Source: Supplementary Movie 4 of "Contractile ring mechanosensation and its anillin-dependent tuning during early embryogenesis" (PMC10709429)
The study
The authors film dividing one-cell embryos in 3D over time, without compressing them, and ask how the contractile ring and the surrounding cell cortex influence each other during cytokinesis, in control, RNAi and mutant embryos.

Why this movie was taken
To follow individual myosin foci both on the cell surface and in the division plane. The embryo is an MRLC (myosin regulatory light chain, mlc-4) RNAi knockdown, chosen because its myosin foci are large and persistent; the knockdown is partial. Green is endogenously tagged non-muscle myosin II (NMY-2::GFP). Some strains in the study also carry a green centriole marker (GFP::SAS-7); whether it is present here is not stated. Left panel: 3D oblique view, showing cell surface and division plane. Right panel: the same embryo with the ring seen en face. Stacks in the study were 31 slices, 1 µm apart, every 5.6 s. No clock or scale bar is visible in the frames supplied; grid spacing is not given.

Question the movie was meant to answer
How do individual myosin foci at the cell surface and in the division plane behave during cytokinesis?

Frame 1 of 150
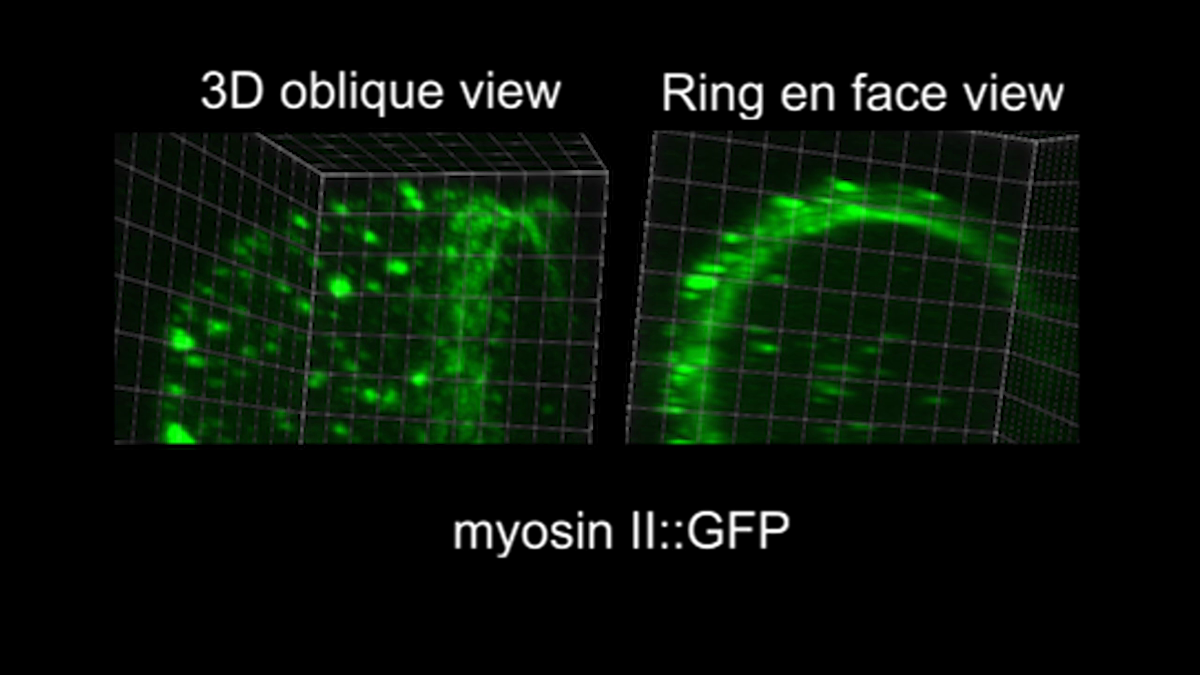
The one-cell C. elegans embryo divides by building a contractile ring of actin and non-muscle myosin II beneath its membrane. Normally, spindle signals activate RhoA at the equator. RhoA promotes actin assembly through formin and phosphorylation of the myosin regulatory light chain, which lets myosin form filaments and pull on actin. The ring is continuous with the surrounding cortex, so its contraction can draw cortex toward the equator, while cortical tension can resist or shape furrowing. Partial light-chain depletion leaves myosin in large, long-lived foci that serve as natural landmarks: tracking them can show whether cortical material flows into the ring and how it moves within the division plane.

Cytokinesis is at an early stage. NMY-2 is already concentrated in an equatorial band, so enough light chain remains for a ring to assemble. En face, the ring is a wide arc around a largely open interior, still close to the surface foci just outside it, so the furrow has ingressed little. Large, separate foci stud the cortex on one side of the band, probably the anterior, where myosin is normally enriched; the band itself is finer-grained. Spots seen inside the arc are too numerous to be centrioles and are probably cortical foci lying in front of or behind the ring. A single frame cannot show flow.

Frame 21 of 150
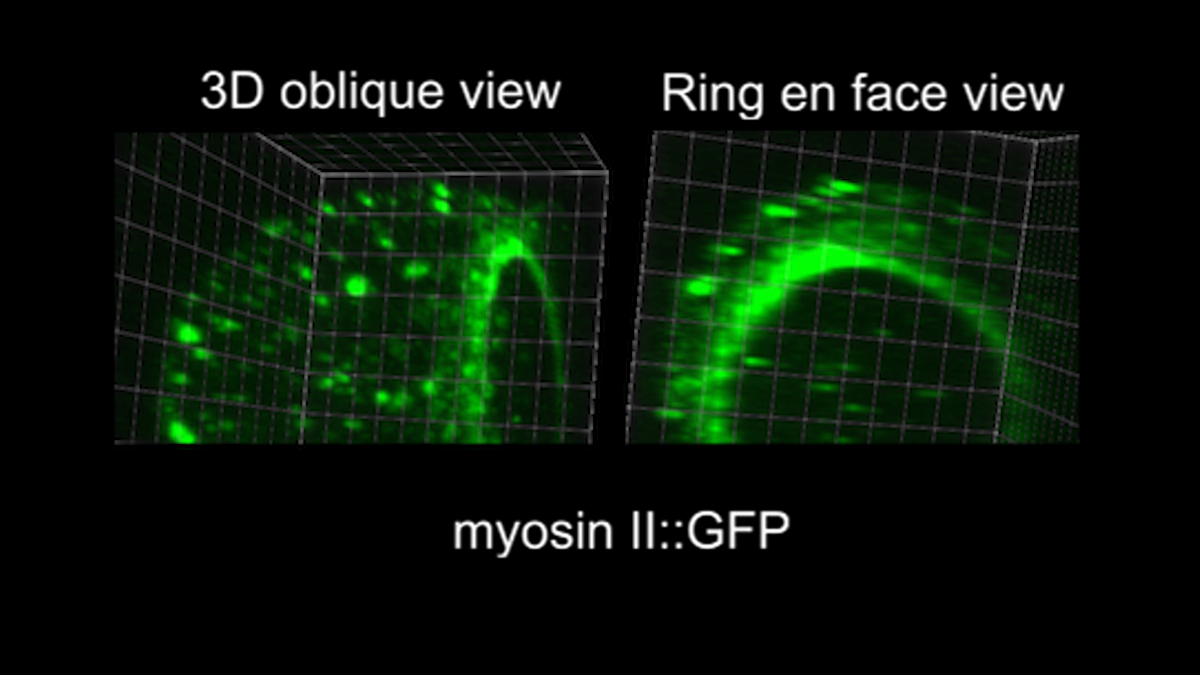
The ring is now constricting and the furrow is ingressing, with the surface cortex drawn along behind it. En face, the NMY-2 arc has pulled clearly inward from the foci that lay just outside it, leaving a fainter myosin haze between them, probably the sloping furrow walls. Its upper part has moved in further than the near side, so closure is uneven so far, though only part of the ring is in view.

The fine-grained equatorial band has become a narrower, brighter rim. Compaction of existing myosin, continued recruitment and delivery by flow could all contribute; the rim now also being seen more edge-on may exaggerate the gain.

On the surface, the large foci keep their identities and shift toward the ring, with those nearest it generally travelling further than those nearer the pole. This graded movement suggests that the cortex stretches as the ring pulls it in. None of these large foci has clearly entered the division plane yet.

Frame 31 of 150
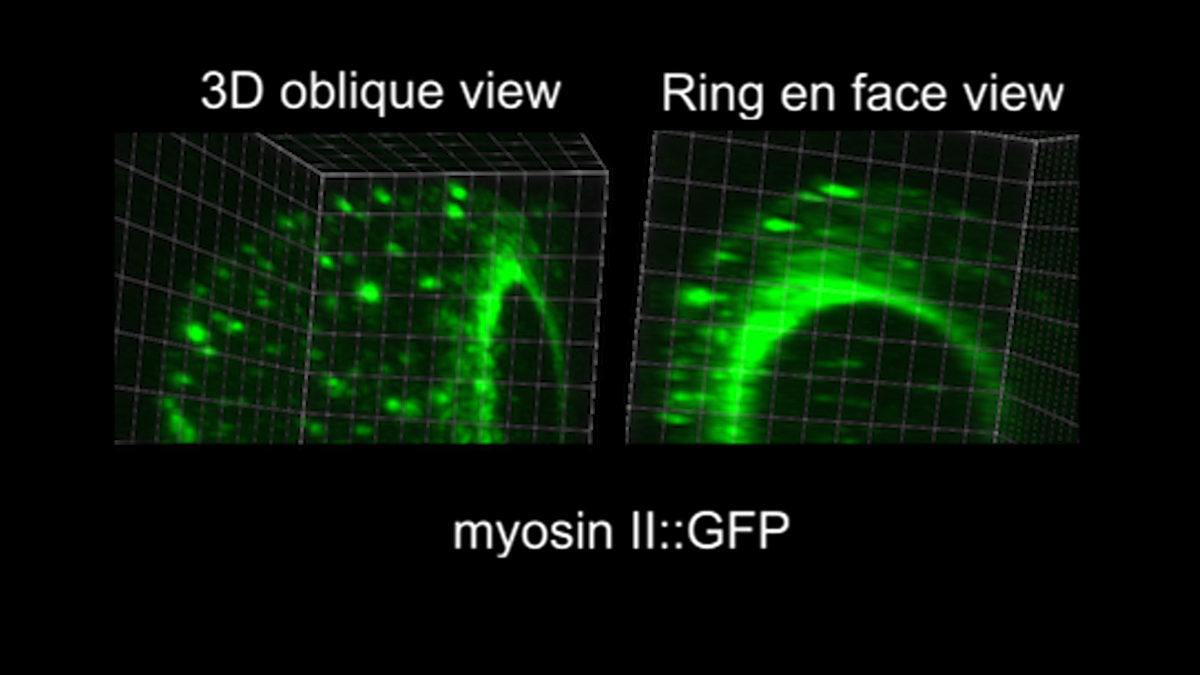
The ring keeps constricting, unevenly at first. En face, the upper arc moves inward more than twice as far as the near side until just before this frame; then both jump in by similar amounts, so over the whole interval the upper arc leads by about one and a half times. Surface foci jump ringward in the same step by two to three times their usual distance, so a stack or more has probably been left out, and the near side's catch-up need not be a real burst. Asymmetric closure is common in *C. elegans* zygotes, where anillin and septins promote it (PMC12013513), so it need not result from the light-chain depletion. The large foci outside the ring shift inward at most about a third as far as the upper arc, and the widening gap is filled by faint, streaky NMY-2, probably cortex being laid out as new division plane behind the rim.

The near side of the rim changes from beaded to more continuous, which would fit foci merging or aligning as the ring compacts, though overlap along the line of sight could also smooth it. A spot just inside this side becomes indistinguishable from the rim as it sweeps past; this could simply be superposition.

On the surface, the same large foci continue toward the ring, those nearer it still moving somewhat further than those by the pole, supporting sustained cortical stretch. None clearly enters the furrow.

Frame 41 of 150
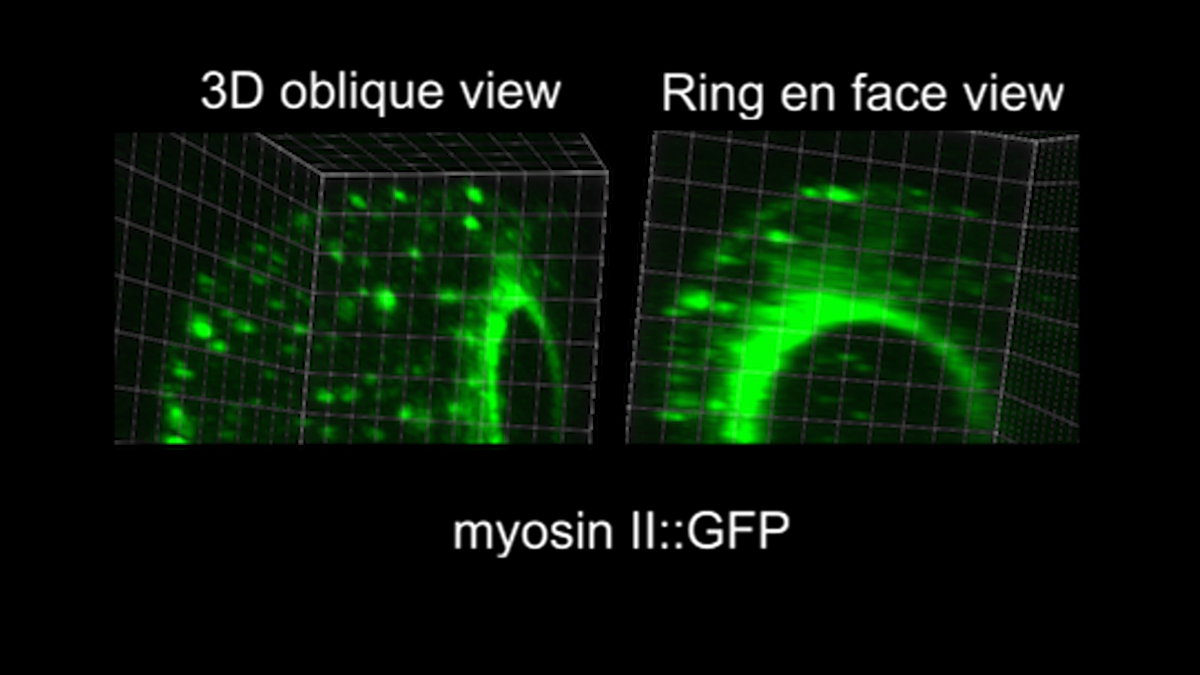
The ring continues to close, now more evenly. En face, the near side moves inward almost as far as the upper arc, and the far arm follows, so the earlier lag of the near side was not fixed. The rim also thickens radially and brightens, especially at its upper shoulder. Myosin is probably accumulating there as the perimeter shortens, although the saturated signal prevents measuring how much. Faint, streaky NMY-2 fills more of the region behind it, fitting continued growth of the division plane.

On the surface, foci from mid-cortex to the furrow edge advance by similar distances, about twice as far as those near the pole. Stretch may therefore now lie mainly toward the pole, though surface curvature foreshortens movement there.

Of two neighbouring foci near the furrow, the inner one moves away from its partner and, en face, a similar focus shifts inward and dims. It may be starting over the furrow shoulder, but it has not reached the ring.

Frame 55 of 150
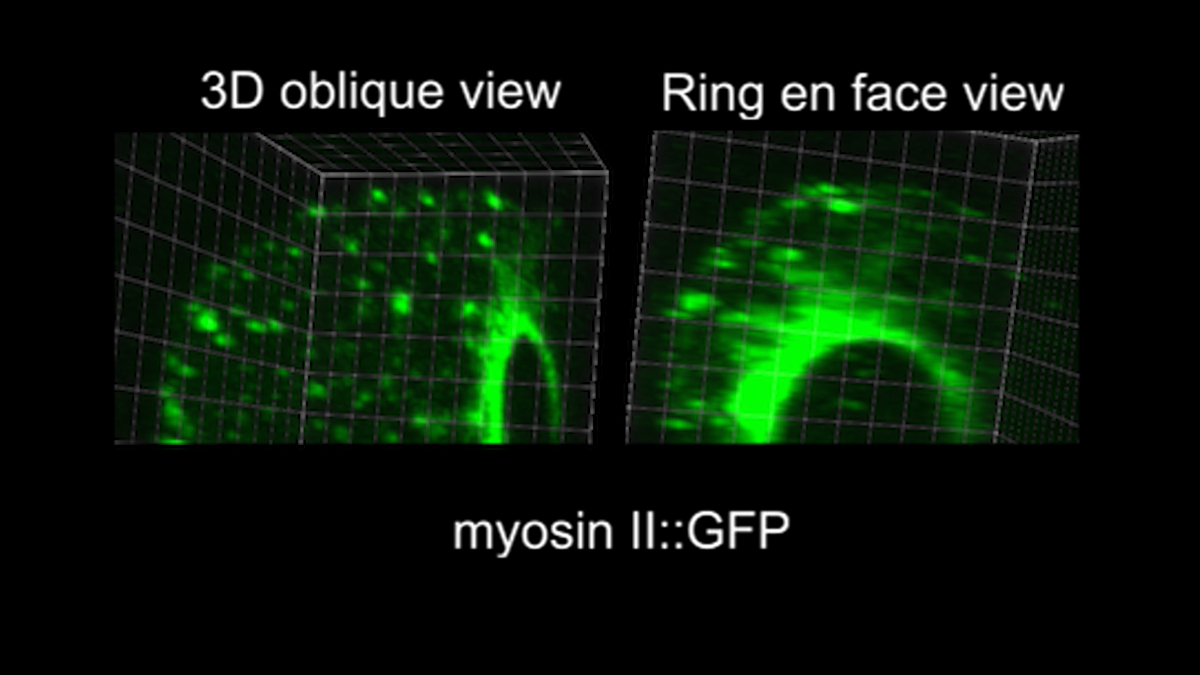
The ring keeps closing and is drawing nearby cortex over the furrow shoulder. En face, the inner edge advances on the upper arc, near side and far arm, without renewed lag on the near side, though each stack now brings less closure than before. The near side also thickens into a broad, NMY-2-rich mass as its inner edge advances further than its outer edge. Convergence of ring myosin and incoming cortical myosin probably both contribute, although saturation and overlap hide their shares.

On the surface, the furrow-side focus of the tracked pair turns inward along the furrow slope and keeps separating from its partner. Until now the ring had run ahead, roughly tripling the focus's distance to its inner edge; over this interval the focus travels inward as far as that edge, so the cortex between them has stopped lengthening overall. The NMY-2 streaks between them may therefore mark the rim broadening outward rather than continued stretch. The focus remains distinct. Another surface focus reaches the rim's outer edge, though incorporation is not shown. Mid-cortical foci keep advancing while polar foci move less, so cortical stretch persists toward the pole.

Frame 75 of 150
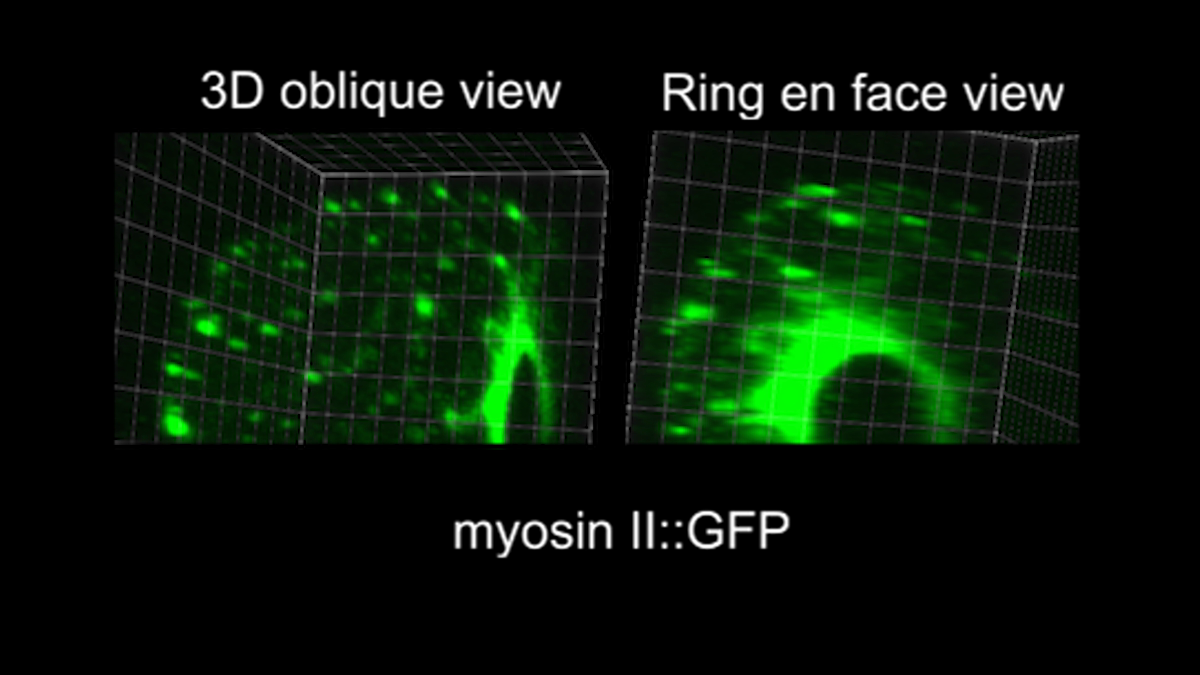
The ring keeps closing, but the fastest-moving side has switched. En face, the near side now advances about two to three times as far as the upper arc and the far arm also closes in, so the opening narrows into a tall arch. Early asymmetry thus does not fix which segment moves fastest. The near-side NMY-2 mass is still broadening, while the far arm stays thinner and dimmer; it probably lies deeper in the imaging stack, so its dimness need not mean less myosin.

The tracked focus on the furrow slope and the upper arc both slow to about half their earlier speed, yet still move inward by the same distance, so the gap between them holds. Cortex there is being carried in with the ring without net stretch. Its partner also turns inward, suggesting that cortex passes over the shoulder in sequence. Another focus loses its outline at the rim's outer edge, consistent with incorporation but also with overlap.

Mid-cortical foci keep flowing ringward while the most polar barely move. Between them, some smaller foci fade, probably through turnover or dilution by stretch, while large ones persist.

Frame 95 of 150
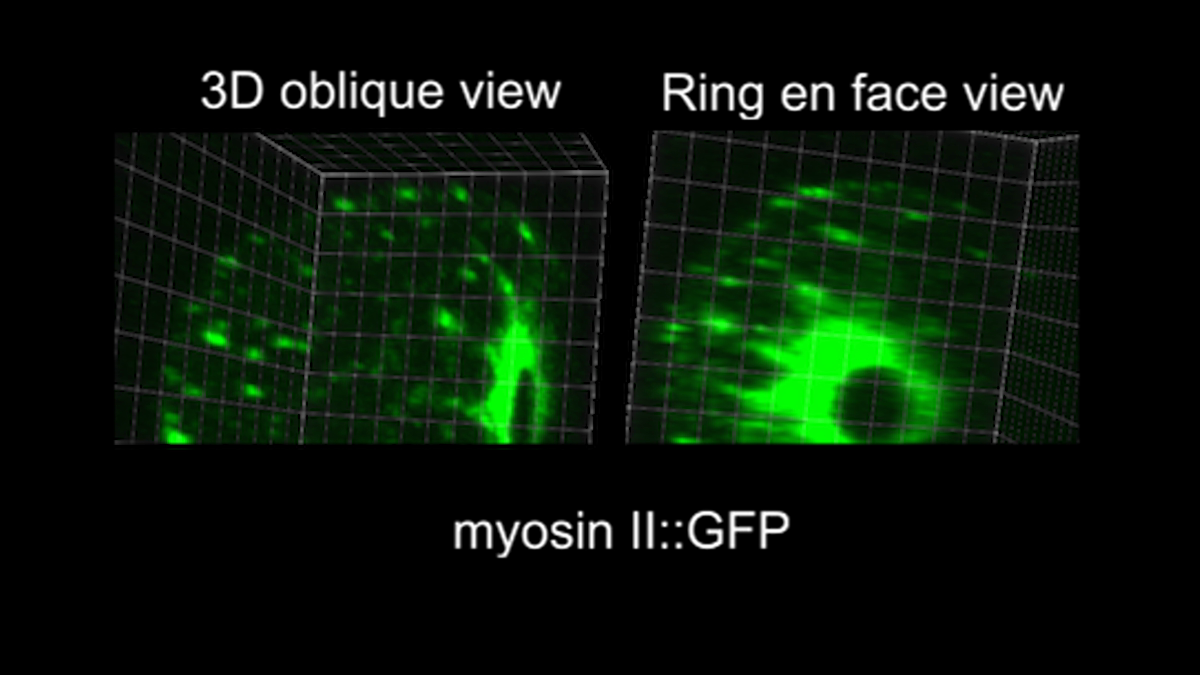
The ring is nearing the later part of closure: its opening has shrunk from a tall arch to a small, nearly round hole as the previously out-of-view lower segment comes in. En face, the near side still closes faster than the upper arc; the far arm roughly keeps up, but its dim edge is harder to place. The far arm brightens without clearly thickening, fitting myosin concentrating as the perimeter shortens.

The NMY-2 mass now has a jagged outer edge. A focus just outside the near side is drawn in until it joins this mass, and neighbouring foci become radial streaks attached to it. This is the strongest sign so far of cortical myosin feeding the ring's outer side, although axial blur could lengthen the streaks and overlap could mimic fusion.

A focus behind the upper arc travels inward about a third further than the arc's inner edge, dimming but staying separate, so division-plane cortex here is beginning to shorten. On the surface, mid-cortical foci keep flowing ringward, about twice as far as polar ones.

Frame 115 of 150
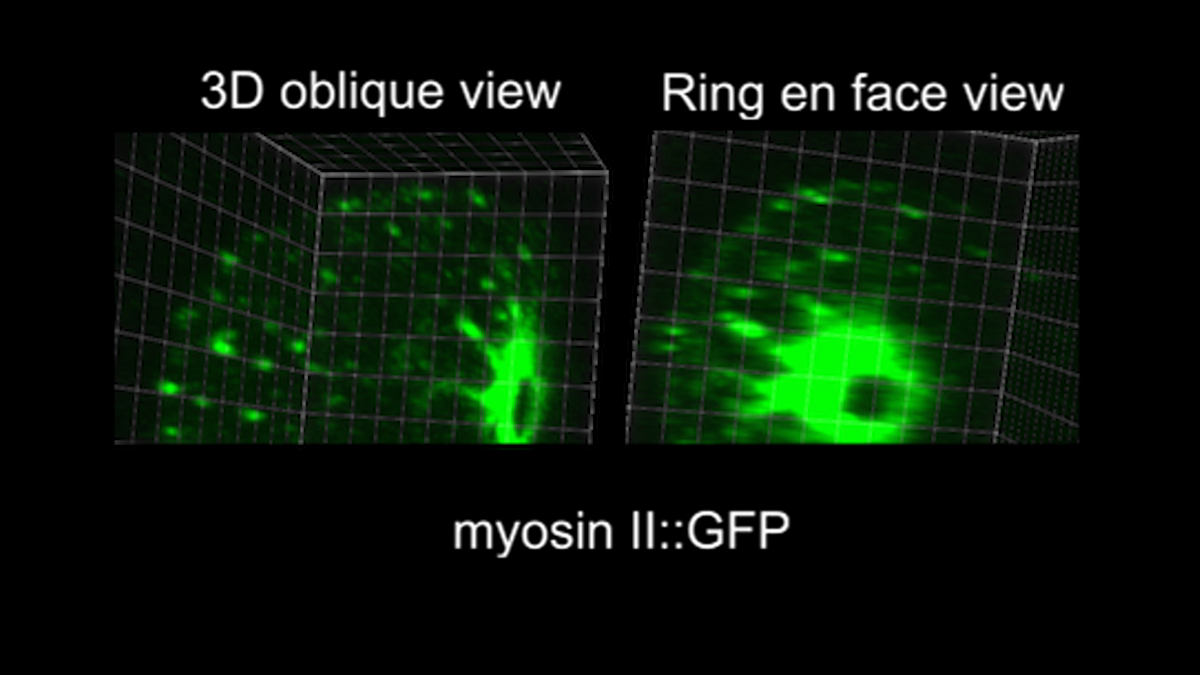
The ring continues to close, but the leading side has changed again. En face, the lower segment now moves in roughly twice as far as the upper arc, with the near side close to the upper arc's pace, leaving a smaller hole. The far arm's blurred edge moves about as far as the lower segment. In control zygotes too, the furrow ingresses first from one side and then from the opposite side in the second half of cytokinesis (PMC6063732), so this switch need not come from the depletion. NMY-2 thickens along the lower segment, so myosin now surrounds the opening more evenly, but the far arm remains dimmer.

Behind the ring, division-plane cortex is shortening. The focus behind the upper arc and another farther out both travel inward faster than the arc's inner edge; the first now abuts the NMY-2 mass as a spur. On the near side, a large focus brightens, elongates ringward and closes in but remains separate, while the mass's spurs draw in and blunt. Myosin-rich cortex is probably piling up against and joining the ring's outer side, although saturation hides whether foci truly merge.

Surface foci nearer the furrow still flow ringward. Polar foci advance little; some shift mainly sideways, perhaps as the cortex rearranges.

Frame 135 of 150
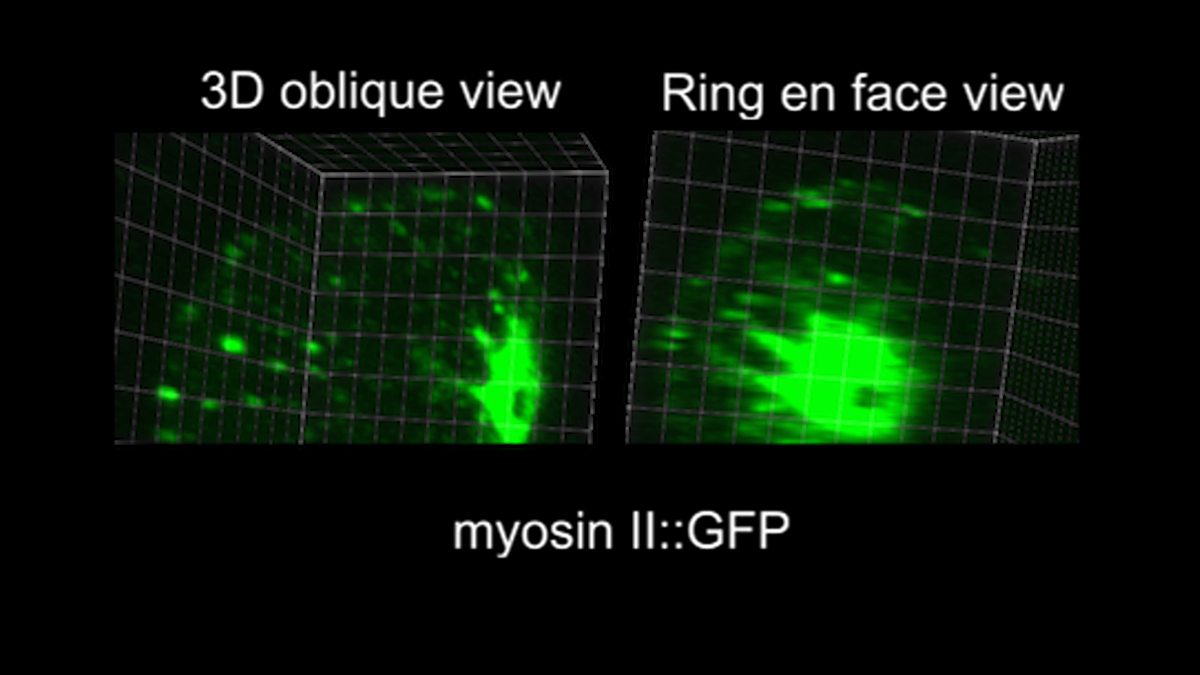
The ring is approaching full closure, and cortical myosin keeps arriving from behind. En face, all sides of the opening now close by similar amounts, reducing it to a small gap. The upper arc and near side keep about their earlier pace, while the lower segment and far arm, which had been leading, slow, so the opening as a whole shrinks somewhat more slowly. The slowing could reflect midzone microtubules resisting the ring, or crowded actomyosin; blur from the bright rim increasingly fills the gap and makes its size hard to measure.

The large near-side focus first touches the NMY-2 mass, then becomes a spur continuous with it. The oblique view shows it pressed against the ring too, strengthening the case for incorporation, although saturation still hides true fusion. The outer focus behind the upper arc moves inward about twice as far as the arc's inner edge, so division-plane cortex continues to shorten. It dims, then brightens again without losing its identity.

Mid-cortical foci still flow ringward while the most polar barely advances, so surface cortex is still being drawn in as the gap closes.

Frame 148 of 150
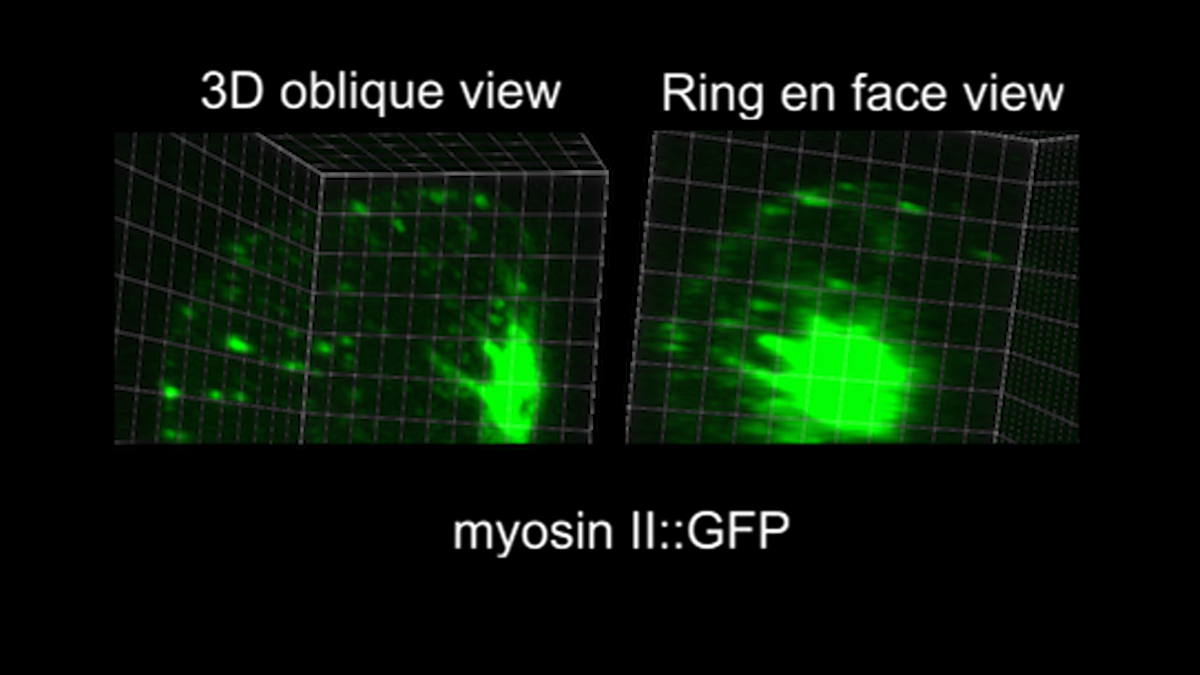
The ring has all but closed, yet cortex is still being drawn toward it. En face, the remaining opening narrows to a faint slit and then can no longer be resolved within the NMY-2 mass. A small dark notch persists in the oblique view, so blur may hide a narrow cytoplasmic connection. Loss of the visible opening is not abscission; in other work, the closed ring matures around the midzone into a midbody.

Behind the ring, the near-side spur shortens and stays continuous with the mass, as expected if cortical myosin is incorporating. The outer focus behind the upper arc dims but still moves inward slightly more than the mass's edge, so shortening there continues weakly. In the oblique view, a radial NMY-2 streak joined to the ring becomes longer and clearer, probably cortex aligned under tension.

Surface flow has become patchy. On the near side, mid-cortical foci still advance about twice as far as a large focus nearer the pole, and the most polar one hardly moves; along the upper surface, foci scarcely move at all, even close to the furrow. Residual ring tension probably sustains what flow remains. Near the pole, two small foci converge, one against the flow, suggesting local contraction, though turnover could mimic this.

